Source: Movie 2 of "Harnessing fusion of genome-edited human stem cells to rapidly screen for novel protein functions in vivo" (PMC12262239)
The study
The authors use polyethylene glycol to fuse human cells that carry different fluorescent tags on endogenous genes, as a quicker route to multi-coloured cells than repeated genome editing, and examine clathrin-mediated endocytosis proteins in them.

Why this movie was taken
It compares two kinds of live human induced pluripotent stem cells carrying the same three tags. Top row: genome-edited control, tagged by sequential editing. Bottom row: a clone expanded after fusing an AP2-RFP; Dnm2-GFP line with an AP2-RFP; ArpC3-HaloTag line. Columns, left to right: Dnm2-GFP (dynamin2, a GTPase for vesicle scission), AP2-RFP (adaptor linking the clathrin coat to the plasma membrane), ArpC3-HaloTag (Arp2/3 complex subunit, which nucleates branched actin; dye-labelled) and merge (Dnm2 green, AP2 magenta, ArpC3 blue/cyan). Single channels are grey. Each corner inset enlarges the dashed box. TIRF microscopy images a thin layer at the bottom of the cells, one frame per second for 5 min; the clock is in the merge. Playback 10 frames/s. Scale bar 5 µm.

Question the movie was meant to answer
How do the three tagged proteins look and behave over time in the fused clone compared with the genome-edited control?

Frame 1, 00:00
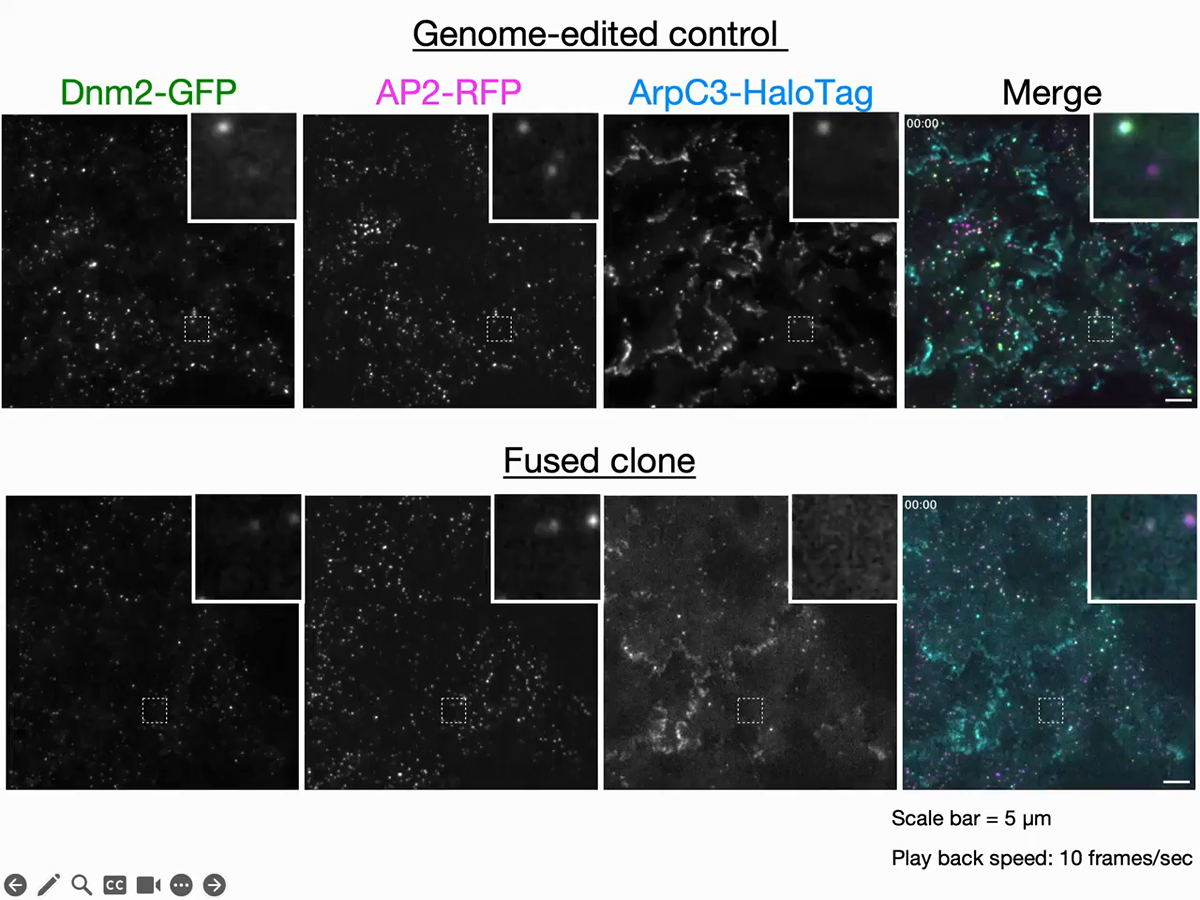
Human stem cells are taking up membrane through clathrin-coated pits on their lower surface, and each punctum is probably one pit or a small cluster. From other work, AP2 binds the membrane lipid PI(4,5)P2 and cargo and recruits clathrin. As the pit deepens, Arp2/3 can nucleate branched actin that helps pull it inward, and dynamin2 gathers at the neck and cuts the vesicle free, usually within a minute or two. The movie asks whether this sequence survives when the tags are combined by cell fusion.

Both cell types already hold pits at mixed stages. In the control inset, one site carries AP2, strong Dnm2 and ArpC3, as expected near scission, while a neighbour has AP2 with little Dnm2, so it is probably younger. In the fused inset, two AP2 sites carry weak Dnm2 and no clear ArpC3.

ArpC3 also forms ragged bands much larger than pits, probably branched actin at protruding cell margins. In the fused clone, Dnm2 looks dimmer and ArpC3 stands out less from a diffuse background, whereas AP2 puncta remain distinct. Tag dosage could explain this: both parents supplied AP2-RFP, but only one supplied each of the other tags. Dye labelling or display scaling could also contribute.

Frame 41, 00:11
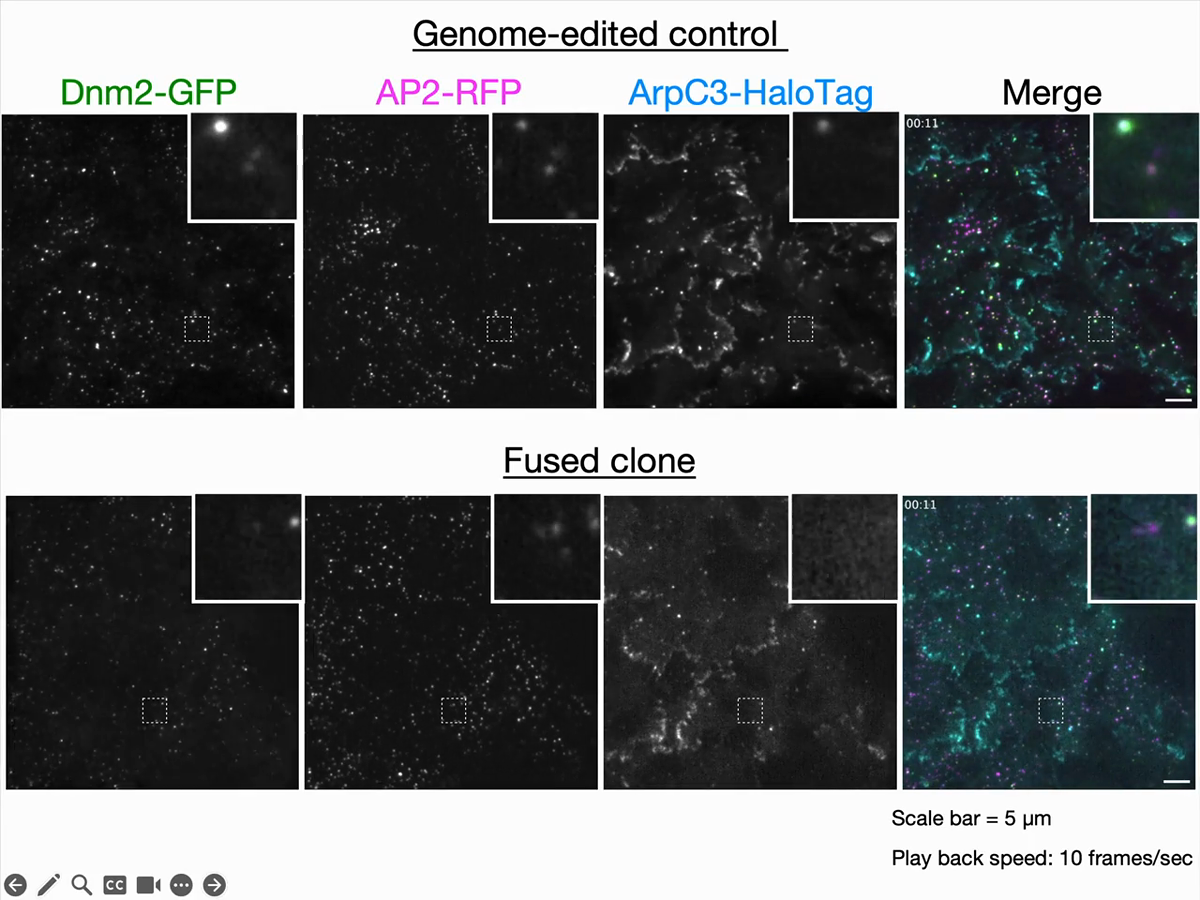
In the fused clone, a pit at the edge of the inset moves into a late stage: its AP2-rich coat gains Dnm2, which is clearly brighter by about 8 s and still strong at 11 s, while AP2 has dimmed by more than half. This order fits dynamin2 gathering on a narrowing neck as the AP2 share of the coat falls, so Dnm2-GFP can still be recruited late after fusion. The vesicle has not visibly left, so scission itself is not yet shown. A faint ArpC3 spot shows there at about 4–8 s and sinks back toward the diffuse signal, so a brief actin burst is possible but weakly supported.

The neighbouring fused-clone site keeps AP2 but loses its faint Dnm2, perhaps a brief visit without scission, and weak AP2 appears below it, possibly a new pit.

In the control, the three-protein site is still building its late stage: Dnm2 rises by about half over these seconds while AP2 stays level, so it was not on the verge of disappearing at the start. Its AP2-rich neighbour now shows faint Dnm2. The larger ArpC3 bands largely hold their positions in both cell types.

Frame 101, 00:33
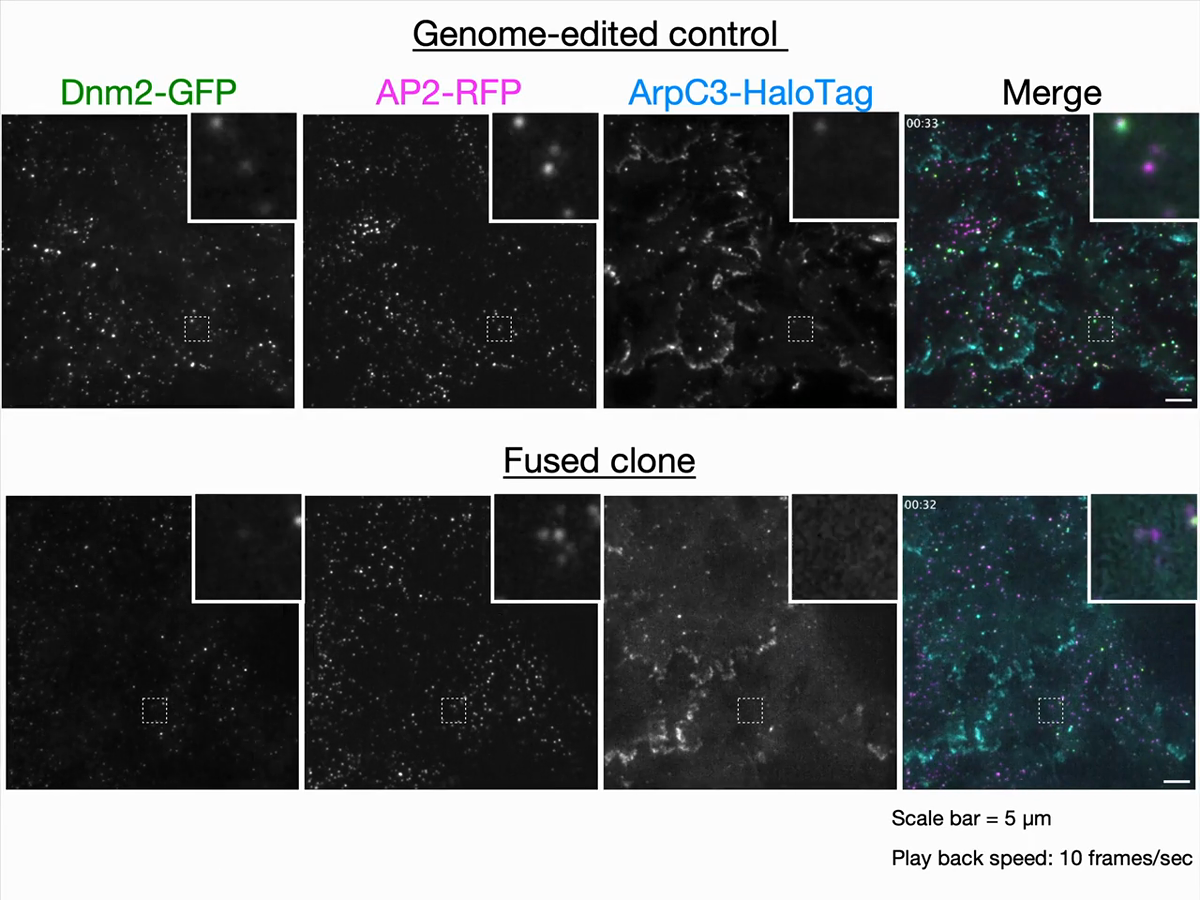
In the control, the three-protein site begins to end its late phase: Dnm2 stays strong until about 22 s, then Dnm2 and ArpC3 fade together to less than half of their peaks by 33 s. This fits dynamin2 and branched actin dispersing after scission, although departure of a vesicle is not directly seen. AP2 at that spot rises a little instead, so a new coat may be assembling there, or the site is a cluster that forms pits repeatedly. The neighbouring AP2 pair brightens with only faint Dnm2, as growing coats should.

In the fused clone, the edge pit keeps strong Dnm2 through the whole interval, although little AP2 remains with it. One dynamin2 phase has therefore already lasted more than 20 s, with no abrupt loss to suggest scission. The site lies on the inset border and drifts across it, so it seems to come and go there, but in the full field the spot is continuous. The three inner AP2 sites persist or strengthen with little Dnm2, supporting the idea that the lowest is a new pit.

Control ArpC3 bands now curl and form small rings, so that actin is remodelling more than it first appeared.

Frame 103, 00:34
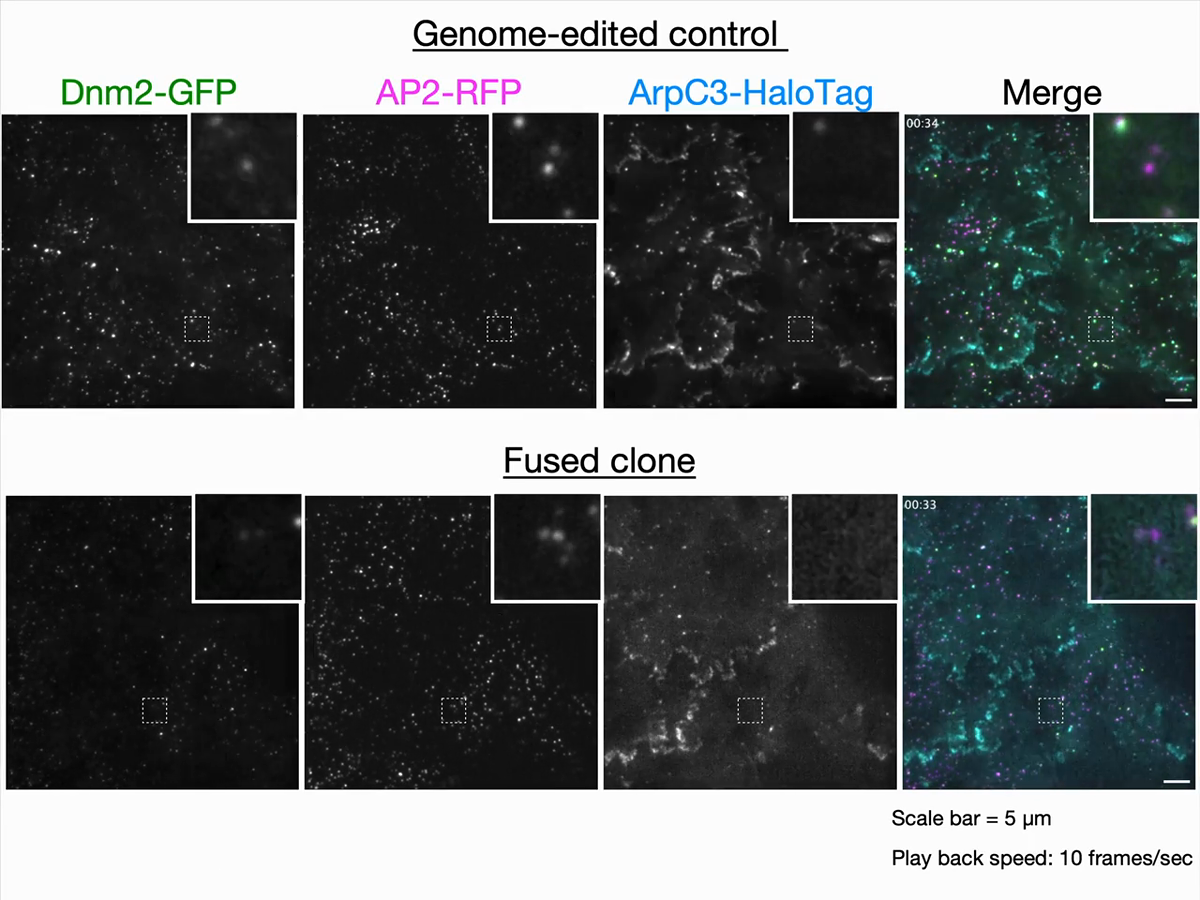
The pits and actin bands are essentially unchanged over this one second. That is expected, because a coat matures over tens of seconds. In the control, AP2 stays strong in the inset's pits, and the ArpC3 bands and rings keep their shapes. Dnm2 is slightly brighter at the AP2-rich neighbour and dimmer at the three-protein site, where Dnm2 and ArpC3 are both down to about a third of their peaks but still present; that late phase is ending rather than over. The fused clone's inner AP2 sites show a hint of Dnm2, while its edge pit remains Dnm2-positive. One-second changes this small could be flicker, so they do not yet show dynamin2 recruitment or scission. The faint wash across the control merge is probably display, not Dnm2 spreading through the cell.

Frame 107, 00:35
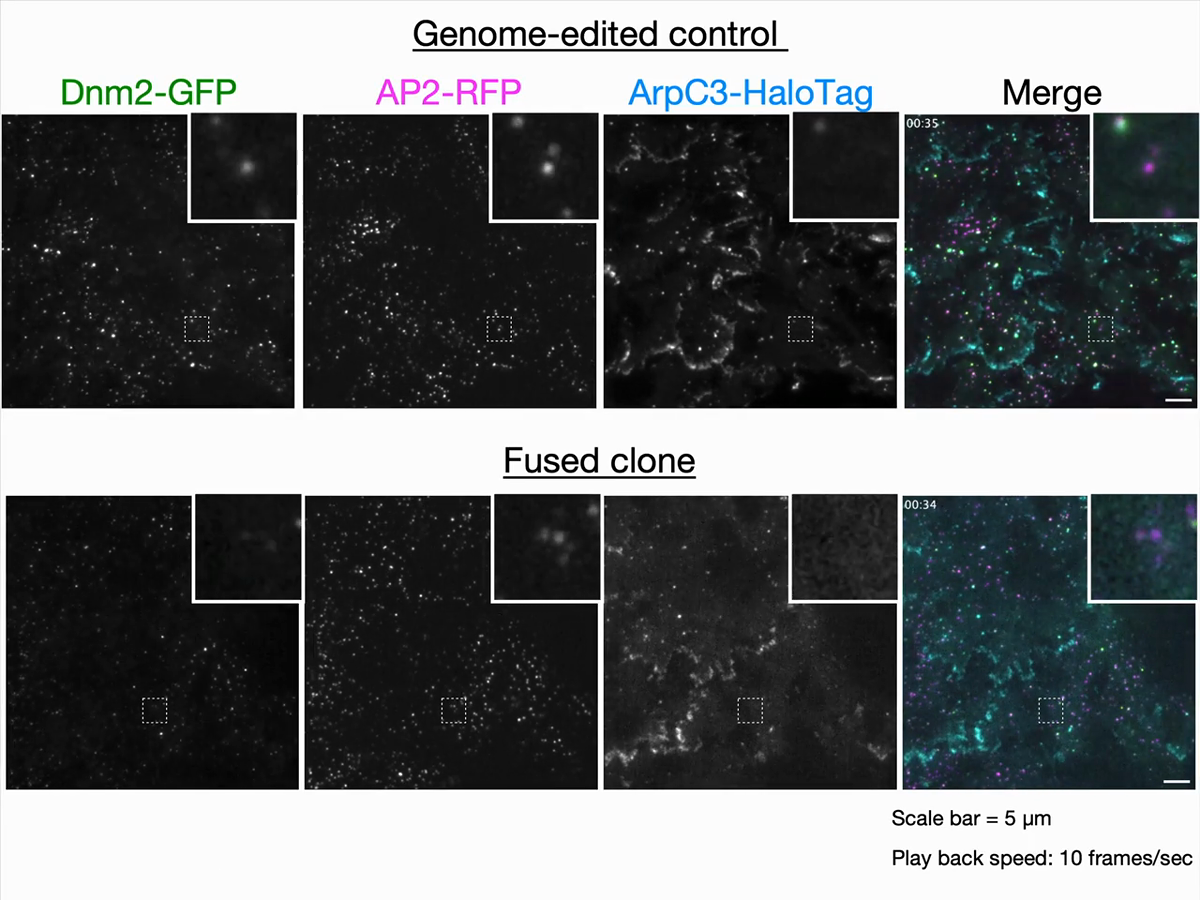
In the fused clone, the edge pit is losing sight of its dynamin2 rather than clearly releasing it. Its Dnm2 is dim in its own channel but still present in the merge, which runs three to four seconds behind that channel, and the site is sliding across the inset border. A real fade is probably starting, because the spot also weakens in the full field over the next few seconds of its own channel, but neither scission nor an abandoned attempt can be told apart here. The inner AP2 sites persist with little Dnm2, so they have not clearly entered a late stage.

In the control, Dnm2 and ArpC3 continue their gradual decline at the former three-protein site, while AP2 only flickers and stays near its earlier level. The coat left there could be a new one, or the remainder of a cluster. The AP2-rich neighbour keeps a strong coat, and its Dnm2 is brighter now, but it wavers enough that recruitment is only a possibility.

The ArpC3 bands and rings hold their shapes in both cell types, so actin at these structures changes little over one second.

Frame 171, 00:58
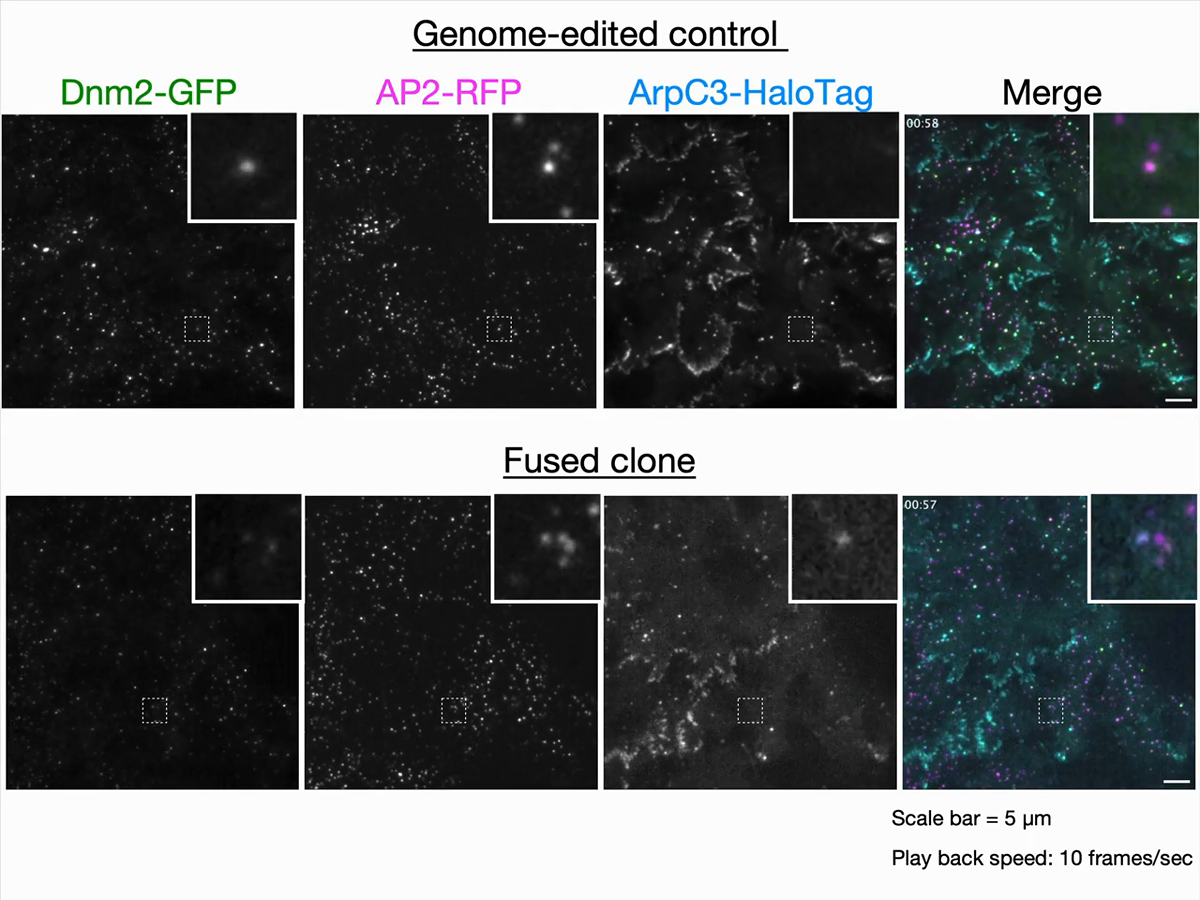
In the fused clone, one of the inner pits recruits branched-actin machinery: ArpC3 appears as a compact spot on its AP2 coat by about 54 s and is still there at 57 s. Dnm2 seems to join it faintly at 54 s, then weakens while ArpC3 and AP2 remain. This fits Arp2/3 nucleating actin on a maturing pit, perhaps ahead of scission, but the persisting coat means internalization is not shown. It also shows that ArpC3-HaloTag in the fused clone can report actin at a pit above the diffuse signal. The edge pit's Dnm2 has faded and its site has left the inset; the AP2 coat now growing near that corner, with little Dnm2, is a separate site above it.

In the control, the former three-protein site loses its Dnm2 and ArpC3 by about 40 s, leaving AP2, so its late phase has ended. Its neighbour keeps a strong coat while Dnm2 rises and falls without ArpC3, suggesting a long-lived pit that has not committed to scission. The larger ArpC3 bands reshape gradually, including the large loop.

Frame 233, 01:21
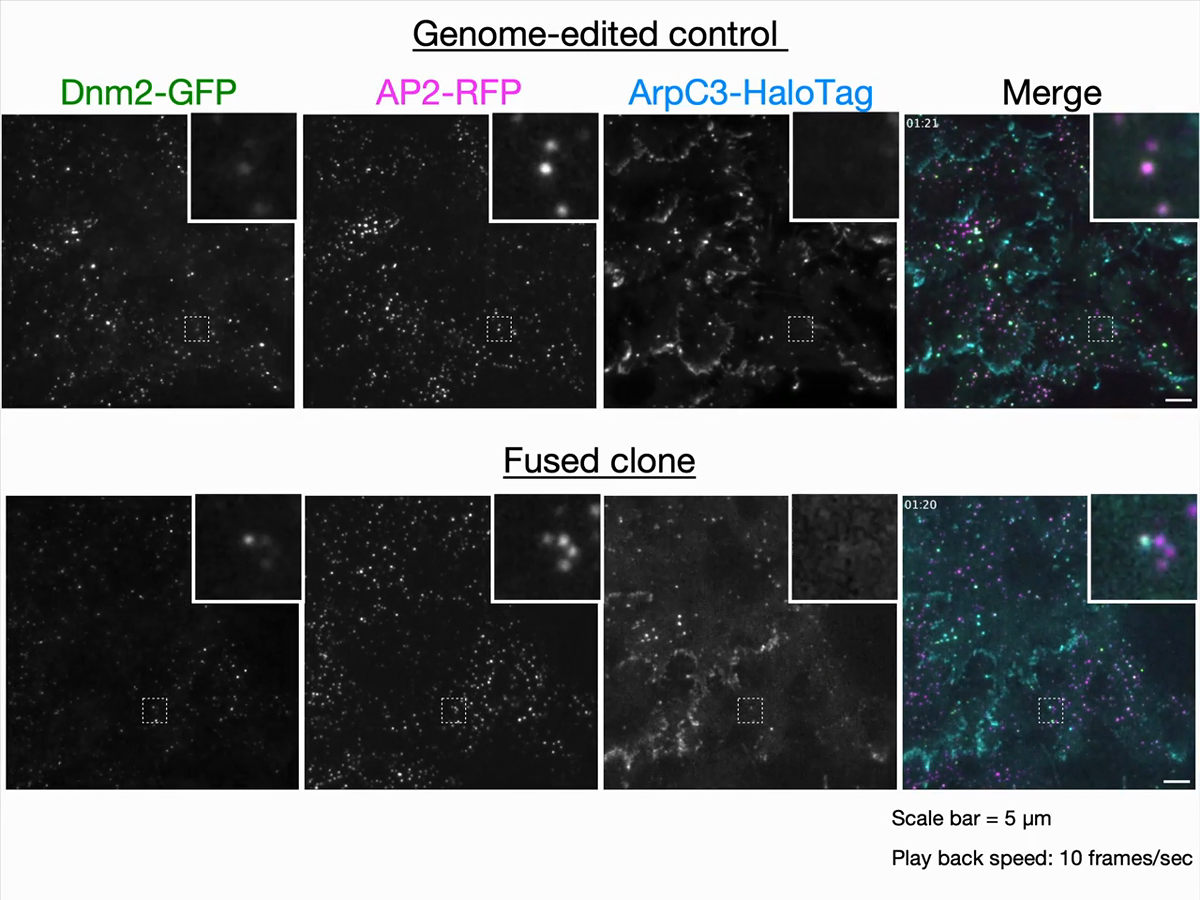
In the fused clone, the inner pit that had gathered ArpC3 now builds up dynamin2 as well. Dnm2 is clear there by about 64 s, strongest near 77 s, and still strong at 81 s, while ArpC3 fades from about 75 s and is nearly gone by 80 s. Dnm2, AP2 and ArpC3 therefore meet at one pit, with Arp2/3 arriving first, as expected if branched actin and dynamin2 work on a narrowing neck. Dnm2 and AP2 remain, so scission is not shown; actin leaves before dynamin2 here, unless its last signal has sunk into the background. The faint Dnm2 at 54–57 s was only a prelude, since most Dnm2 arrived later.

In the control, the AP2-rich pit keeps its coat while Dnm2 wavers, then falls to a fainter level by 77–81 s without ArpC3, supporting a long-lived pit still short of scission. The AP2 site below it strengthens, as a growing coat would. The large ArpC3 loop thins and becomes patchier, probably through actin turnover.

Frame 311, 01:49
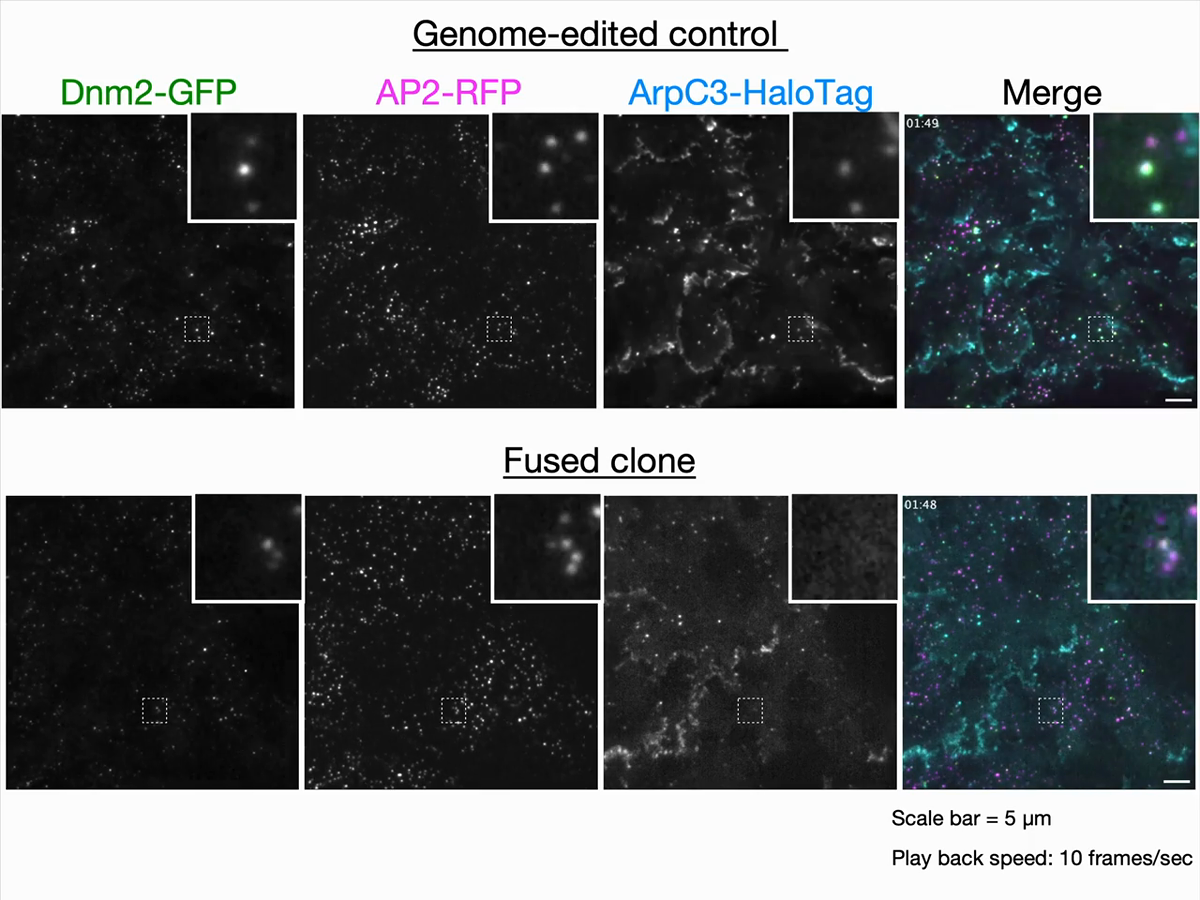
In the control, the long-lived AP2-rich pit finally enters its late phase: ArpC3 appears by about 95 s and is clear by 100 s, Dnm2 climbs strongly through 109 s, and AP2 dims. The earlier Dnm2 wavering was therefore not commitment; sustained dynamin2 arrives together with branched actin. The pit below goes first, gaining ArpC3 and Dnm2 from about 90 s and peaking near 100 s. By 109 s its Dnm2 has dropped to about a third of that peak while ArpC3 lingers, as expected if actin outlasts scission. Its AP2 has fallen by more than half but has not vanished, so part of the coat or a neighbour remains.

In the fused clone, the ArpC3-positive inner pit loses its Dnm2 between about 80 and 92 s, but its AP2 dims by only about a third and the coat is still there at 109 s. Release of dynamin2 fits scission from a small cluster, while a failed attempt would also leave the coat, so this sequence is incomplete. An adjacent coat gains modest ArpC3 near 92 s and Dnm2 from about 100 s. Arp2/3 before dynamin2 thus recurs in the clone, although ArpC3 is harder to see there.

